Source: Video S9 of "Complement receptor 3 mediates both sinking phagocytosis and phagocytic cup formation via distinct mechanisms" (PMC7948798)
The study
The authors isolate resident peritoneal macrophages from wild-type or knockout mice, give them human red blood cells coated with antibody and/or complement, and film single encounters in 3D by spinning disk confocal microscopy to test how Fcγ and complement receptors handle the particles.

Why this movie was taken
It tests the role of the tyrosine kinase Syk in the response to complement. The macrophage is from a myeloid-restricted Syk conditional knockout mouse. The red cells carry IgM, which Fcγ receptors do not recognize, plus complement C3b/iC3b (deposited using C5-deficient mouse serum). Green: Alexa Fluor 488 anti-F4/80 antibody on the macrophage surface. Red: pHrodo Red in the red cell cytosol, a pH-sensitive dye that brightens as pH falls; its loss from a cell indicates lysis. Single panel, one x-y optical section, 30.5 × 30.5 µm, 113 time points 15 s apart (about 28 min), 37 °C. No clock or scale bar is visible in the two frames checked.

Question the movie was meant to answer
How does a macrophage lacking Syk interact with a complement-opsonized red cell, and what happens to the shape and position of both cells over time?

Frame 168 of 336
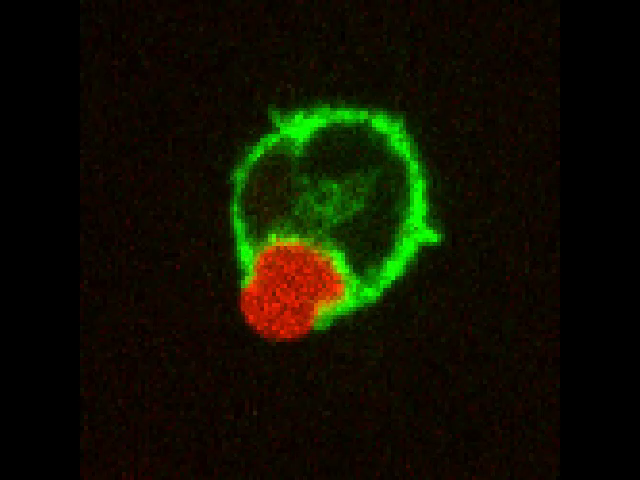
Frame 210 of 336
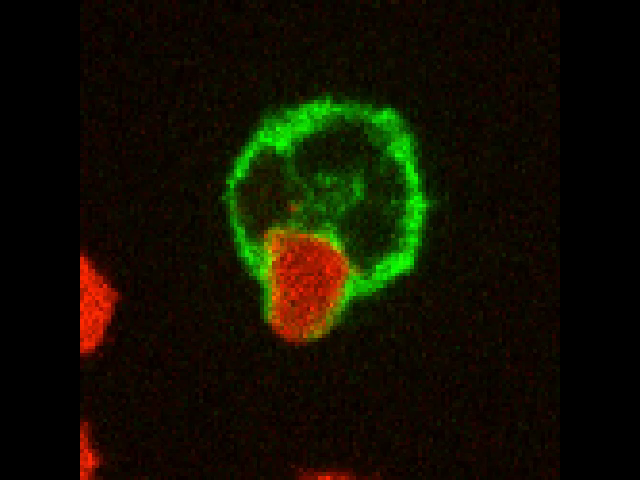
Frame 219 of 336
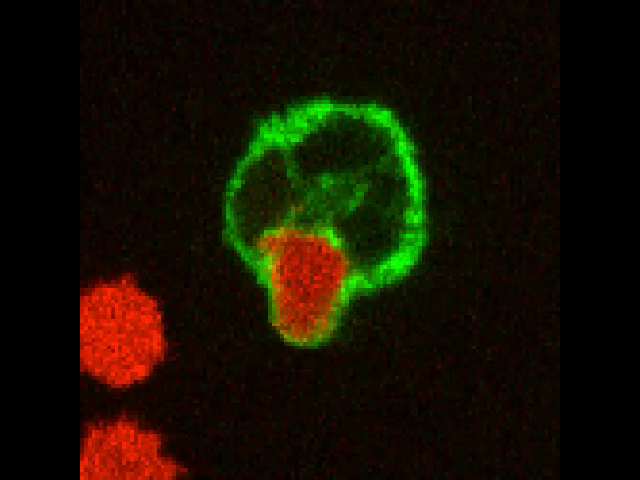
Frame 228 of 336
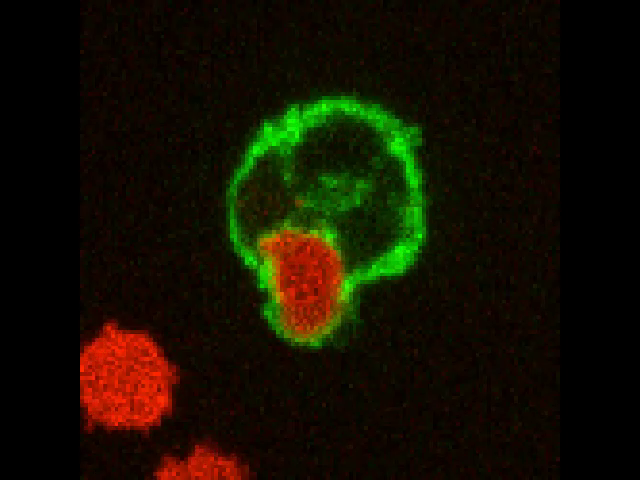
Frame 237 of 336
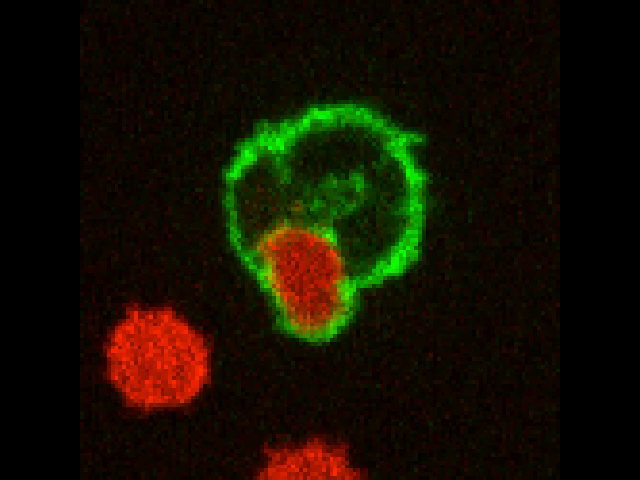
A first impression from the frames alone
Sinking through a waist first, then a thin sleeve over a nearly stationary tip. Seen: the prey is pinched at the level of the macrophage outline (168-182) and more of it passes inside. Then its outer end barely moves while F4/80 label creeps along both outer flanks and meets over the tip (192-219). Known: complement uptake without Syk has been described as sinking through a narrow opening. Inference: this cell combines two mechanisms in sequence, squeezing and then thin membrane advance, so Syk loss may spare a close-fitting protrusion even though no tall cup forms. The sleeve may start when inward movement stalls. Rotation of the pair in depth is the main alternative.

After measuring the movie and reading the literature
Thin sleeve over a stalled, half-swallowed red cell
In one macrophage lacking the enzyme Syk, a complement-coated red cell sank part way in, its outer end stopped moving for about nine minutes while thin macrophage membrane spread over it, and then the rest went in; this exact order was seen in this one cell only.

The limits come first. The full sequence is seen in one of six events that I could follow in section. The tests that would show mechanism, 3D reslicing, actin or myosin imaging and inhibitors, cannot be run on these files, and one rotation test failed.

A macrophage lacking Syk is expected to take up a complement-coated red cell by slow sinking. In this one, the prey tip approaches the cell centre until about frame 120, then stays at 8.8-9.5 um to frame 231, about nine minutes, while the cell keeps its size. The inner end creeps inward by about 1 um, so the prey is stretched. A shallow waist forms at about 180-192. Meanwhile the bare part of the prey outline falls from half to a third, then from a quarter to almost none by frame 222. Bleed-through is about 7% of rim signal and cannot explain this. The tip then moves in, from 9.1 to 7.1 um.

The first reader's order needs correction. The stall and the first advance of membrane come before the waist. The final in-plane closure is preceded by label over the prey face, so membrane outside this section was probably ahead. Rotation in depth is unlikely as the main cause, because prey area is steady and an internal vacuole stays in section, but it is not excluded.

The other movies narrow the claim. In Video S8, one Syk-null cell grows a sleeve over a protruding lobe, but its tip starts inward with about a quarter of the outline still uncovered; its neighbour never grows one and stays a bare hourglass. So a sleeve is seen in two of three Syk-null events, and cover-then-withdraw in one. In the DAP12-null cell of S14, cover and entry happen together. In the double-knockout cells of S11 and S12, prey squeeze in with at most a partial sleeve, leaving a small bare bud.

The paper already holds the main idea. It says sinking comes with varying membrane protrusion around the entry site, marks this in a Syk-null cell (Fig. 11B), names a combination of sinking and enfolding in DAP12-null cells, and suggests Src-family kinases. Fig. 5B appears to show this cell but skips the sleeve stage. What I did not find there is the measured stall and order.

This is therefore a real observation and a new case of a described behaviour. Active protrusion, two distinct mechanisms and a stall-triggered sleeve remain untested. Reslicing existing stacks for completed and partial Syk-null events would show whether sleeves go with completion.

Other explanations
1) Rotation or tilt in depth as main cause, about 15%. Against: macrophage radius and prey area (35 to 33 um2, frames 168-222) are steady; a dim internal vacuole stays in section about 4 um from the centre. For: a real in-plane turn of 10-14 degrees, one section only, and the rim-correlation rotation test failed.
2) Sleeve already ahead above or below the section, about 50% as a contributor to the 216-219 jump. For: rising label over the prey face from about 195 while free cells stay at 0.13-0.16. It changes the timing, not the existence, of the sleeve.
3) Residual Syk and a slow cup, about 10%. Fig 5C does count a few cups in Syk cKO cells; against: the stall and cover take about 9 min versus 2-3 min for a cup. Deletion in this cell is untestable.
4) Bleaching, saturation or bleed-through, under 3%: values are normalised to the far rim; free-cell edges stay near 0.07.

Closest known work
PMC7948798 (opened; the source) is nearest: sinking plus protrusion around the entry site, including Syk cKO (Fig 11B). Left as new: only the measured long stall and cover-then-withdraw order, in one cell. PMC8191298 (opened, passages; commentary): no cups after Syk deletion, hourglass sinking; no sleeve in the passages read. PMC7744523 (opened, passages): Syk-KO HL60 cells; says Syk accelerates engulfment of complement-opsonised targets; no stepwise sequence in the passages read. PMC7291270 (not opened): VASP at complement cups. PMC12132572 (not opened): Phactr4, lamellipodia and iC3b uptake.

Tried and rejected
My earlier wording that S8 repeats cover-before-withdrawal is withdrawn: finer timing shows overlap. 'Three of four movies show it' is also withdrawn; it mixed genotypes and partial sleeves. The first segmentation returned nothing. Rim-profile correlation as a rotation test hit its limit in many frames and was dropped. S11 tracking after about frame 220 and S14 after frame 90, plus frames 51 and 63, merge two red cells and were discarded. Reading 216-219 as fast in-plane closure was dropped. S12 was judged by eye only. Five searches gave nothing closer than the source.

